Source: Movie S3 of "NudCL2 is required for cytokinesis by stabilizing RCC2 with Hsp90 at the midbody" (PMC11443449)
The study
The authors use CRISPR/Cas9 to knock out NudCL2, a co-chaperone of Hsp90, in human HEK-293 cells. They film living cells to test what the protein does in cytokinesis, the physical separation of the two daughter cells.

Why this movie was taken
It belongs to a set (Movies S1-S6) comparing wild-type cells with two NudCL2 knockout lines, KO-1 and KO-2. From the file order this is probably a KO-2 cell, but the file has no genotype label, so this is unsure. Single panel, differential interference contrast (DIC, transmitted light, grey); no fluorescent marker is visible in the frames supplied. 40x objective, 37°C, z-sections taken every 5 min, 30 frames. The clock is hours:min, with 00:00 the first frame in which separating sister chromatids are seen; the first frame has no clock and the last reads 02:20. No scale bar is visible in the frames supplied.

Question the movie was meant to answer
How does a cell without NudCL2 proceed through division, and what is the outcome of cytokinesis, compared with wild-type cells?

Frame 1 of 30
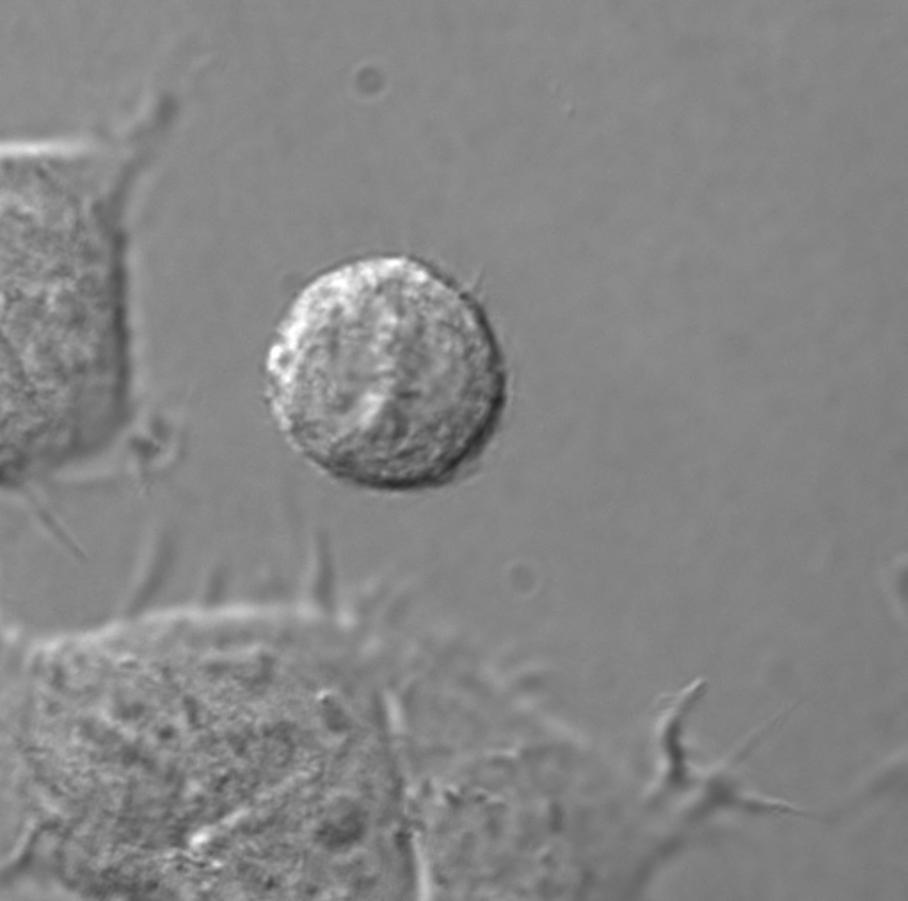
The central HEK-293 cell is in mitosis, probably at metaphase and close to separating its chromatids. It has rounded up, as mitotic cells do when they loosen their adhesions and their actomyosin cortex stiffens. Across its middle an uneven ridge, visible by refractive contrast alone, is most likely the chromosome plate seen edge-on. The smoother cytoplasm on either side fits a spindle that excludes larger organelles, though its microtubules cannot be seen. The clock has not started, so chromatid separation has not yet been recorded. The flattened neighbours, with fine protrusions and, in one, a nucleolus-like body, look like interphase cells.

Normally, once all kinetochores are attached, the anaphase-promoting complex triggers loss of cohesion and the spindle pulls the chromatids apart. The central spindle then directs RhoA to build an actomyosin ring at the equator. The ring constricts to a midbody bridge, which ESCRT-III finally cuts.

NudCL2 helps Hsp90 stabilise client proteins; in other work these include the dynein regulator LIS1. The experiment asks which of these steps falters without it: furrowing, bridge stability or abscission. This cell is probably a knockout, but nothing visible yet marks it as abnormal. If the plate predicts the division plane, the furrow should form along it.

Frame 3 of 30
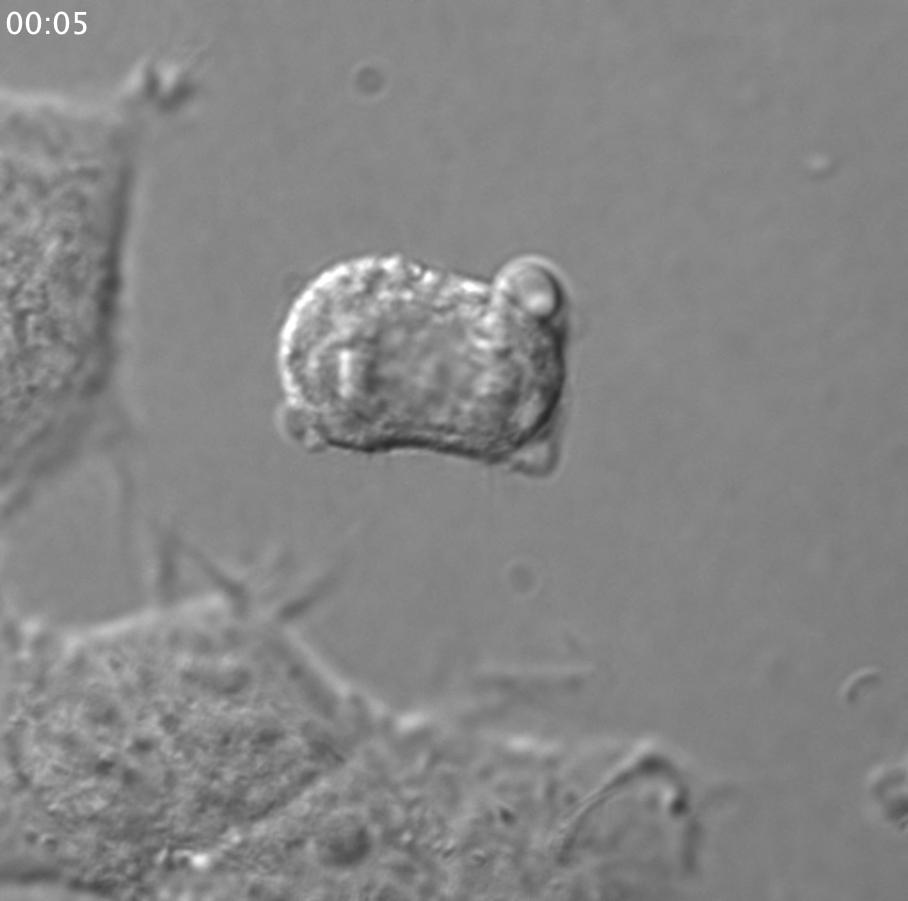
The cell has passed through anaphase and begun cytokinesis. By 00:05 the single plate has become two chromatid masses lying well apart, each near a pole, with smoother cytoplasm between them where the central spindle should lie. The whole cell has lengthened along that axis, as expected if anaphase B is pushing the poles apart while the equator tightens. Both flanks now curve inward in the plane of the former plate, so the furrow is forming where the plate predicted. RhoA and myosin II are probably driving this, though neither is labelled.

The polar cortex is also giving way. Blebs appeared at one pole at 00:00, before any clear furrow, and by 00:05 both ends carry them. In other dividing cells, such blebs vent pressure as the equator contracts and the polar cortex softens. Wild-type cells bleb too, so this is not in itself a defect. Chromatid separation and furrow placement look intact, leaving later ingression and abscission to be tested.

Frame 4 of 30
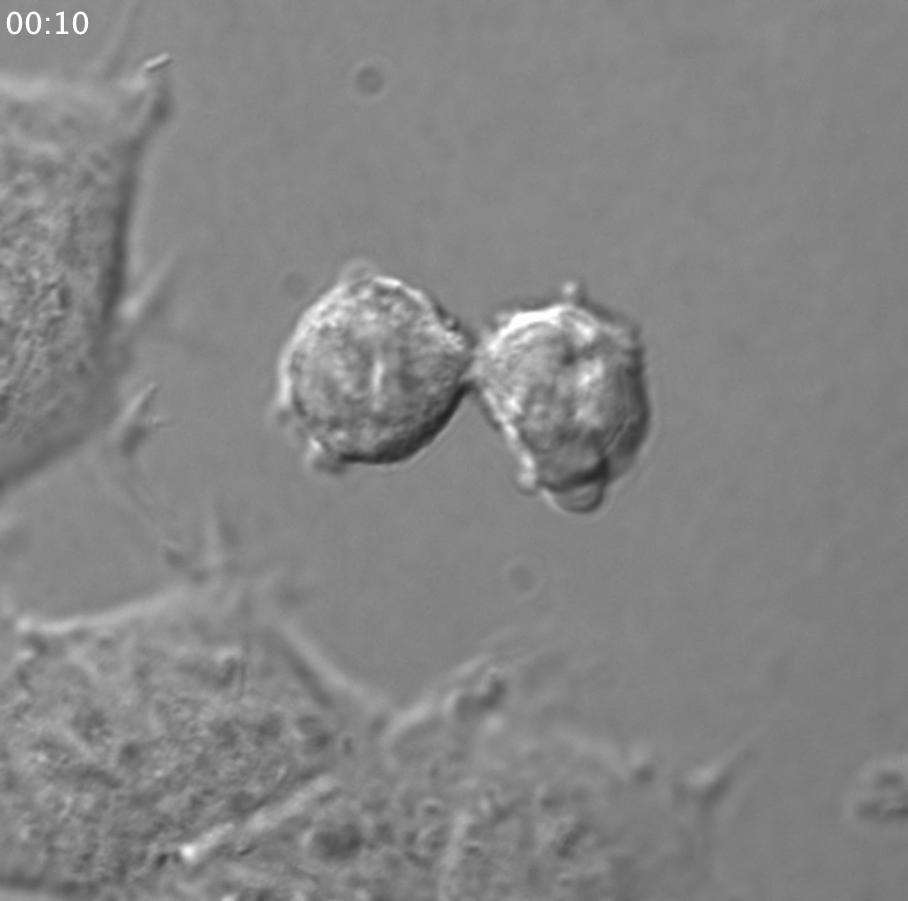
The contractile ring has done most of its work within five minutes. At 00:05 the cell had only a shallow waist; by 00:10 two near-spherical daughters of similar size are joined by a narrow neck. Ring closure has probably squeezed the central spindle into a compact bundle there, the precursor of the midbody, though DIC does not resolve it. Such rapid, nearly symmetric ingression argues against a major failure of RhoA–myosin II contraction in this cell.

The chromatid masses have moved further apart, mainly because one daughter has shifted outward. Each now lies near the middle of its own daughter, so segregation still looks even, with no obvious chromatin trapped in the neck. The large polar bleb has gone and a different one bulges from the same daughter, suggesting that its cortex yields and reseals locally within minutes.

Cytoplasmic continuity probably persists through the neck. The remaining test is whether this bridge matures and is cut, or reopens.

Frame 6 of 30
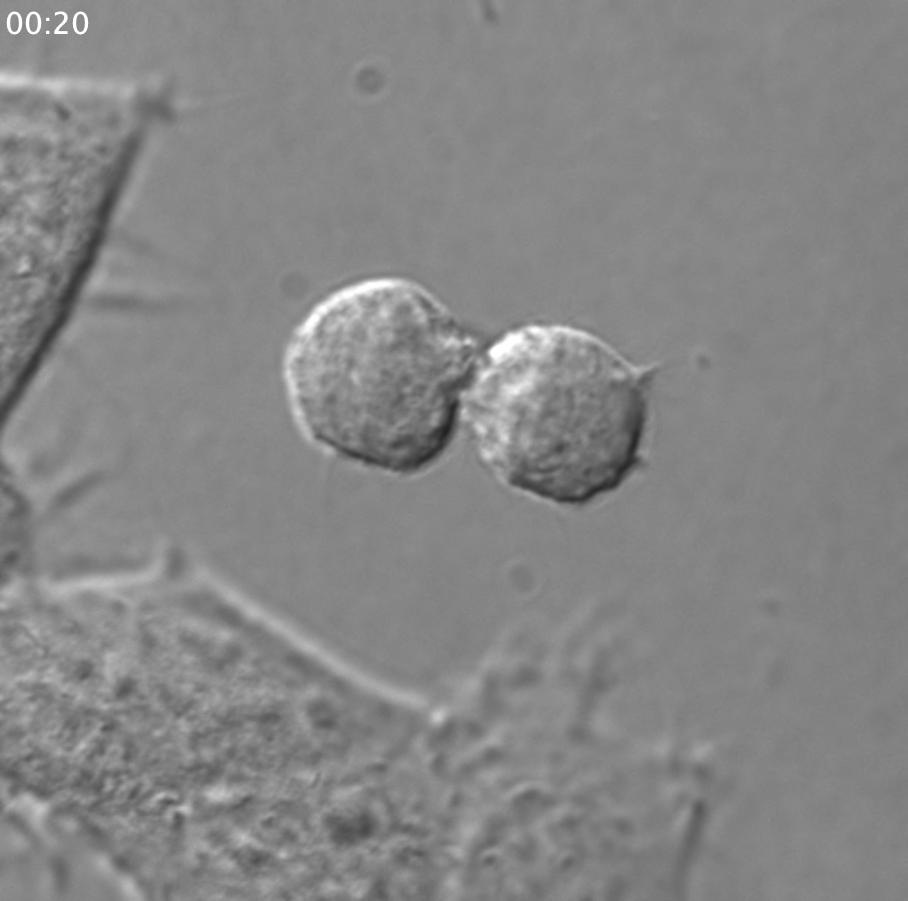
The daughters are leaving the turbulent phase of ingression and entering early bridge maturation, with their cortices settling as the furrow finishes. The blebs still present at 00:10 are almost gone by 00:15, and by 00:20 both daughters are smooth and round. Probably, pressure from the closing ring has eased while actin and myosin have rebuilt a continuous cortex under the membrane.

The neck first shows as a short bridge at 00:15. By 00:20 the second daughter has rounded up and moved back against its sister, partly hiding the bridge. The cleft remains on both sides, so this looks like close apposition, not furrow regression, though DIC cannot show whether cytoplasm is still shared.

The chromatid ridge in one daughter, clear until 00:15, has faded. Decondensation and nuclear envelope reassembly would explain that, but so would a focus shift. A small spike on the outer side of the other daughter may be a retraction fibre or an early attempt to re-adhere.

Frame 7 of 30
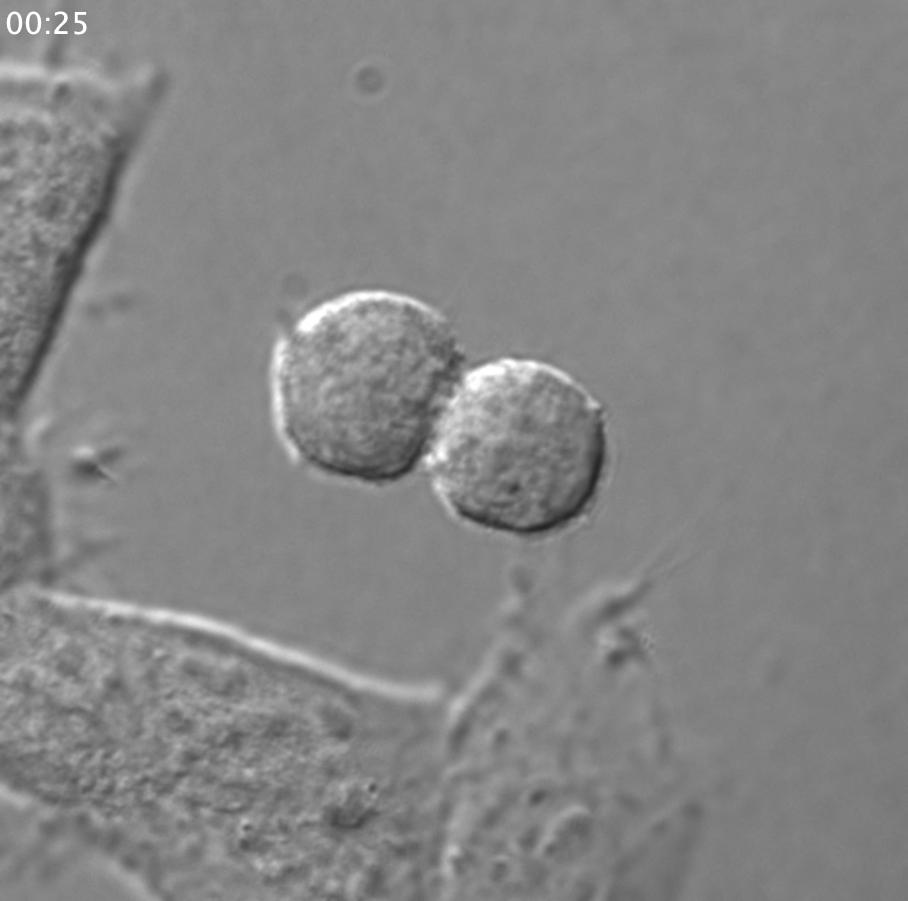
The daughters are being drawn more tightly together while still round: between 00:20 and 00:25 their centres go from about 0.8 to 0.7 of the mother cell's diameter apart, and the pair's axis tilts slightly, broadening their contact. Weak attachment to the dish probably lets them roll, while the short bridge and perhaps cadherin adhesion hold them together. This pause is not obligatory: in Movie S1, probably wild type, the daughters have already tapered and moved about 1.2 diameters apart by this time. In Movie S4, probably also wild type, they are as close as here, so closeness alone does not mark a defect. Early regression could also widen the junction, but notches persist on both sides and a boundary still runs between the two bodies, which favours apposition. The bridge itself is now hidden, so its integrity cannot be judged.

The spike on the second daughter's outer side has shrunk to a small nub as that cell moved inward. This fits a retraction fibre or brief attachment letting go, although attachments nearer the dish could lie below this plane. Both cortices stay smooth without large blebs, and no chromatid ridge is evident in either daughter, which is compatible with decondensation but does not prove it.

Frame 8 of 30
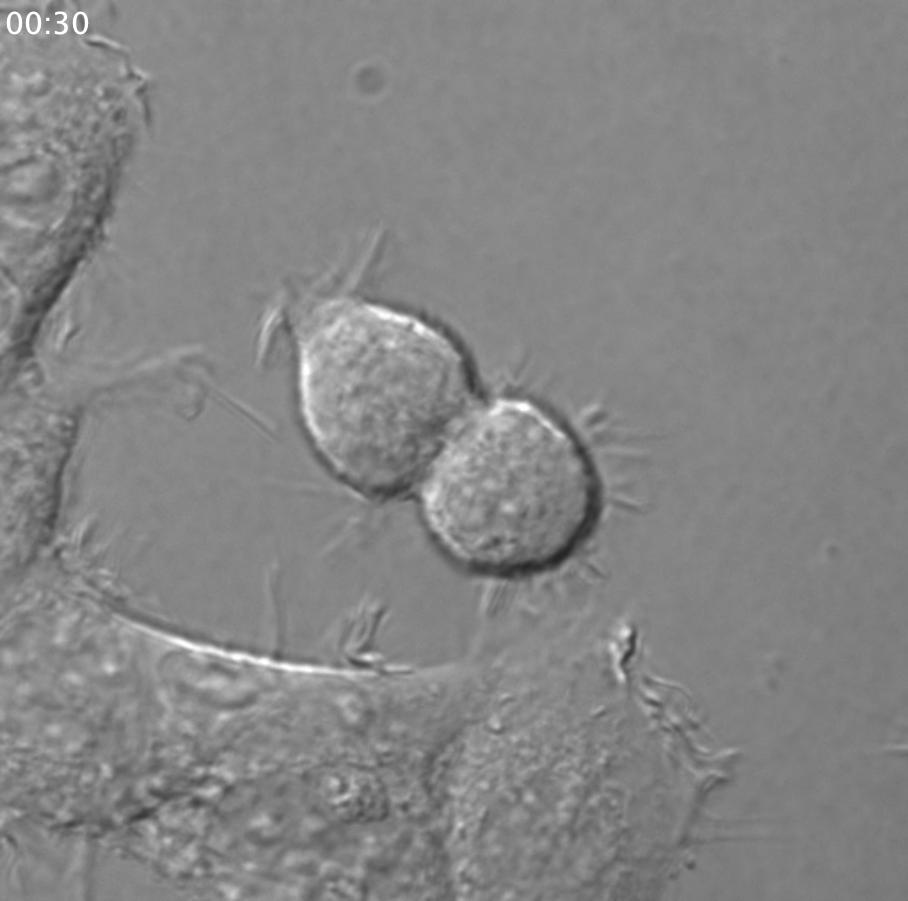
One daughter is making a first attempt to re-attach and spread, as cells do when falling Cdk1 activity lets integrin adhesions and Rac-driven actin recover. By 00:30 it has changed from a sphere to a teardrop, its outer pole drawn into a broad, thin protrusion tipped with spikes. Its sister is still round but ringed by fine fibres. These could be new filopodia or retraction fibres left from mitotic rounding. The focal plane has dropped toward the dish, since the neighbours' fine edge protrusions have also sharpened, so some fibres may have been there already, and part of the protrusion too.

The pair's axis has tilted further and the contact is perhaps slightly broader, but both clefts and a boundary remain. Apposition is still likelier than regression, though the bridge stays hidden. If spreading continues outward, traction should pull the daughters apart and test that link.

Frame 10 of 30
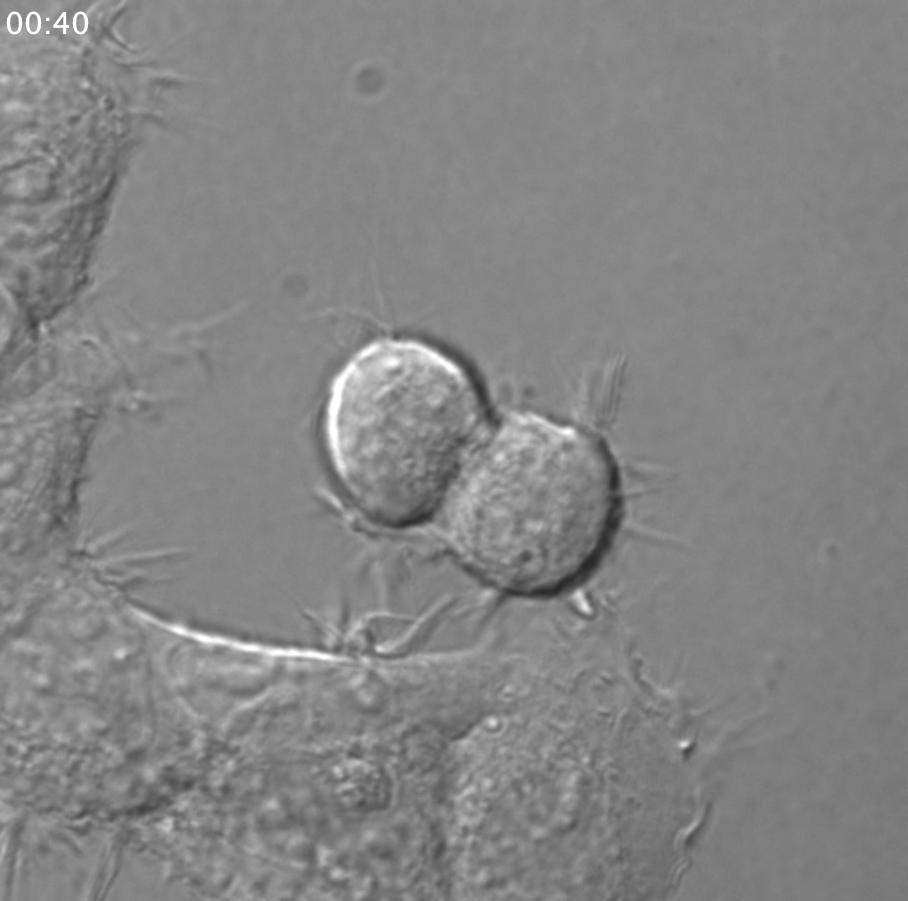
The first attempt at spreading has not held: the teardrop daughter's outer protrusion narrows by 00:35 and is gone by 00:40, leaving a smooth, rounded pole with a few fine fibres. Probably its adhesions were too weak to resist cortical tension, so the edge collapsed and the pair shifted toward the neighbouring cells, leaving the link between sisters untested by outward pull.

Protrusive activity now appears on another side. By 00:40 a thin, spiky sheet lies along the base of the pair at the neighbour-side cleft, running from under the first daughter to its sister's flank; it could be a Rac-driven lamellipodium of either daughter. The second daughter also lies against a neighbour's edge, where ruffles and filopodia are remodelling, so new cell–cell contacts may be helping anchor it.

The sheet partly fills one cleft, but the opposite notch and the boundary between daughters persist. That favours thin basal spreading over furrow regression, though DIC cannot show whether the hidden bridge is intact or cut.

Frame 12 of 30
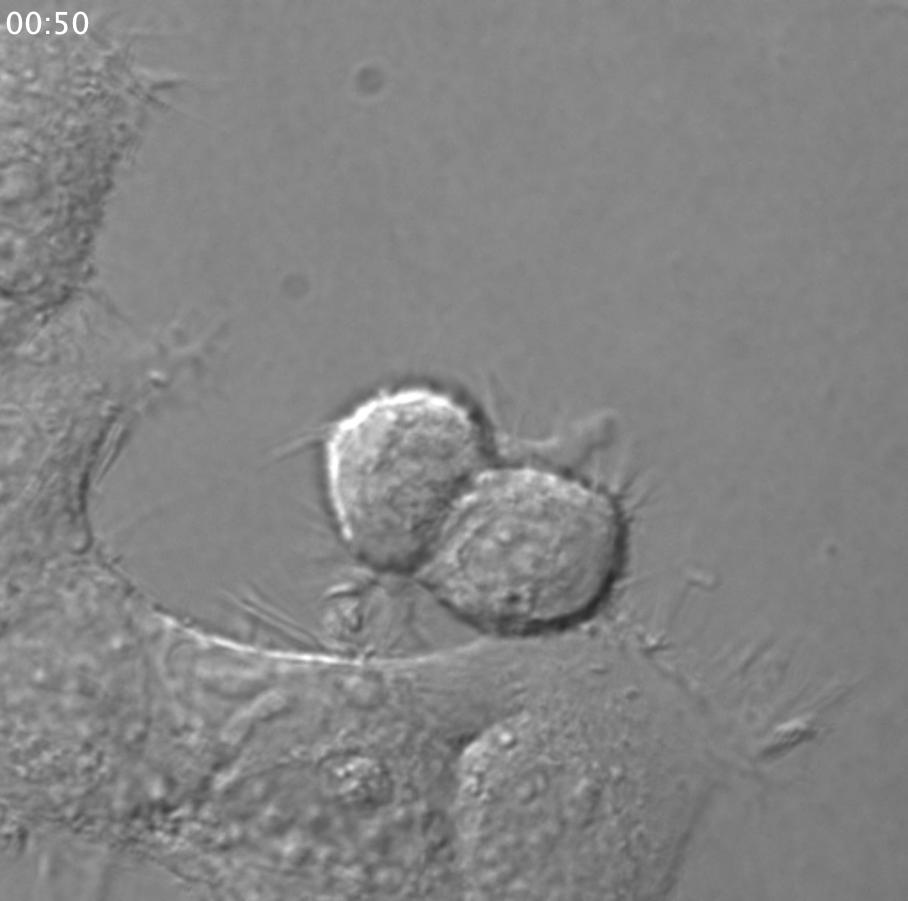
The daughters are now anchoring to their neighbours and returning to an interphase-like state. At 00:45 fine strands link the cleft side of the first daughter to a ruffling patch on the neighbour's edge. By 00:50 a thin, ribbed sheet spans that gap, and the pair has moved closer to the neighbour. Actin-driven protrusion followed by myosin pulling on new contacts would explain this, although the sheet could belong to either daughter or to the neighbour.

The second daughter has changed from round to oval. At the opposite, free-side cleft a thin ruffle has emerged; it is rooted beside the first daughter and passes along the second's edge, so it more likely belongs to the first. Inside the second daughter, an oval outline with nucleolus-like bodies has appeared, probably a re-formed nucleus. Its sister shows no equally clear nucleus.

The boundary between daughters is sharper and both clefts persist, further weakening the case for regression. The bridge remains hidden, so abscission is still unresolved.

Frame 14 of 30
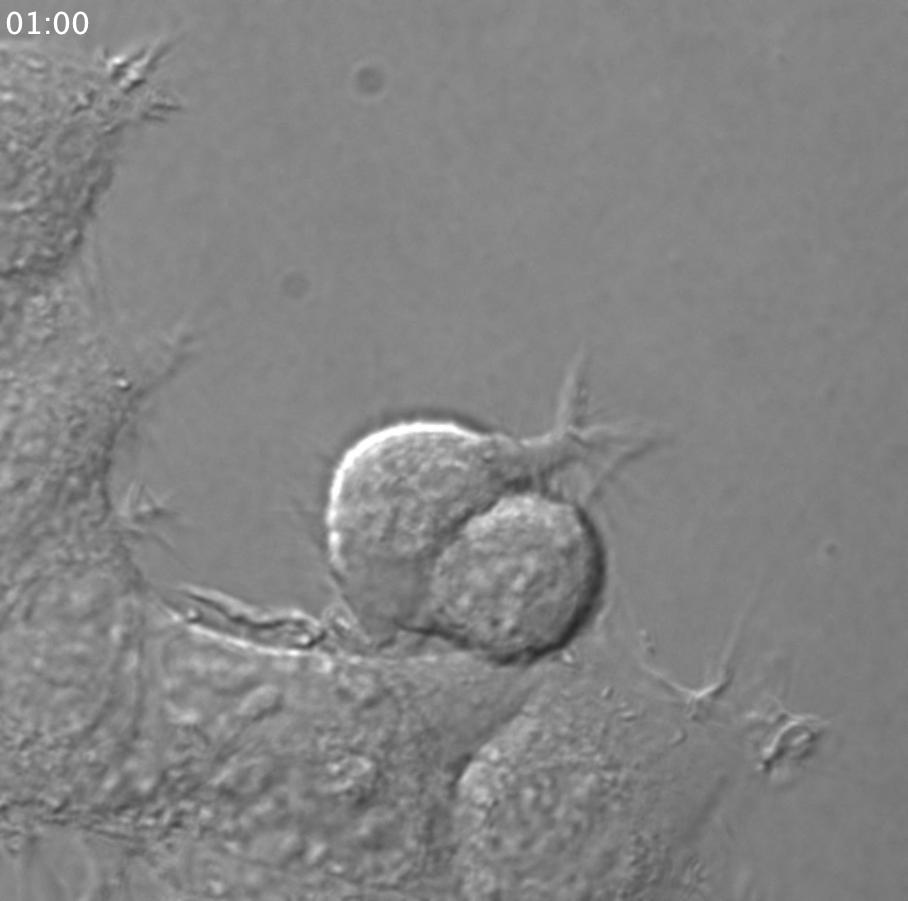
The first daughter is spreading a second time, while its sister stays compact. At 00:50 a dark margin still closed off its end facing the neighbour. By 00:55 that margin has opened into the thin sheet, and by 01:00 smooth, organelle-poor cytoplasm reaches the neighbour's edge, as expected of an actin-rich lamella gaining adhesion. Its other end tapers into a broad stalk with branching, spiky tips that grows out of the free-side ruffle, so this daughter is now protruding from both ends at once.

The second daughter goes from oval back to round, nestled in its sister's crescent. Its nuclear outline is clear at 00:55 but lost at 01:00, probably through rounding or a small focus shift. Spreading is thus unequal, perhaps because the second daughter rests partly on the neighbour. The two centres are now only about half a mother-cell diameter apart.

The sister's protrusions now occupy both clefts, making these weaker evidence against regression. The persisting curved boundary still favours two bodies, but a hidden bridge could remain.

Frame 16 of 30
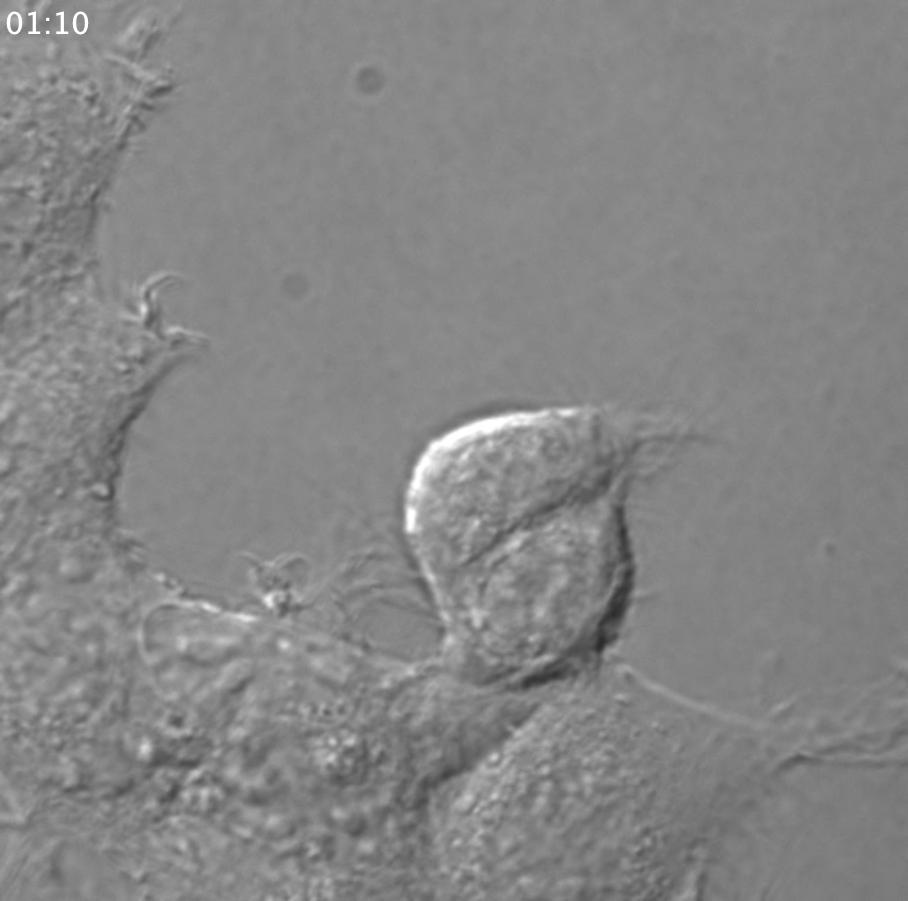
The boundary between the daughters is now only partly visible, so their separation cannot be taken for granted. At 01:00 a curved boundary enclosed the second daughter; by 01:05 its part nearest the neighbour has faded, and by 01:10 only a straight slit remains, running in from the free-side cleft and ending inside the pair. Beyond it the flank is smooth and unnotched, with granular cytoplasm seemingly continuous. Furrow regression would look like this, if the hidden bridge was never cut and its membrane anchorage to the midbody weakened. Overlap of one daughter by the other, in a single focal plane, would hide the boundary equally well, and the first daughter's lamella lay over just this side at 01:00.

The pair has also become more compact. The first daughter's lamella has drawn back from part of the neighbour's edge, leaving curved, probable retraction fibres, and its branched protrusion has shortened, so its spreading again failed to hold. The second daughter is no longer round, and an oval, probably nuclear outline shows again within it. A second nucleus sharing that cytoplasm would support failure.

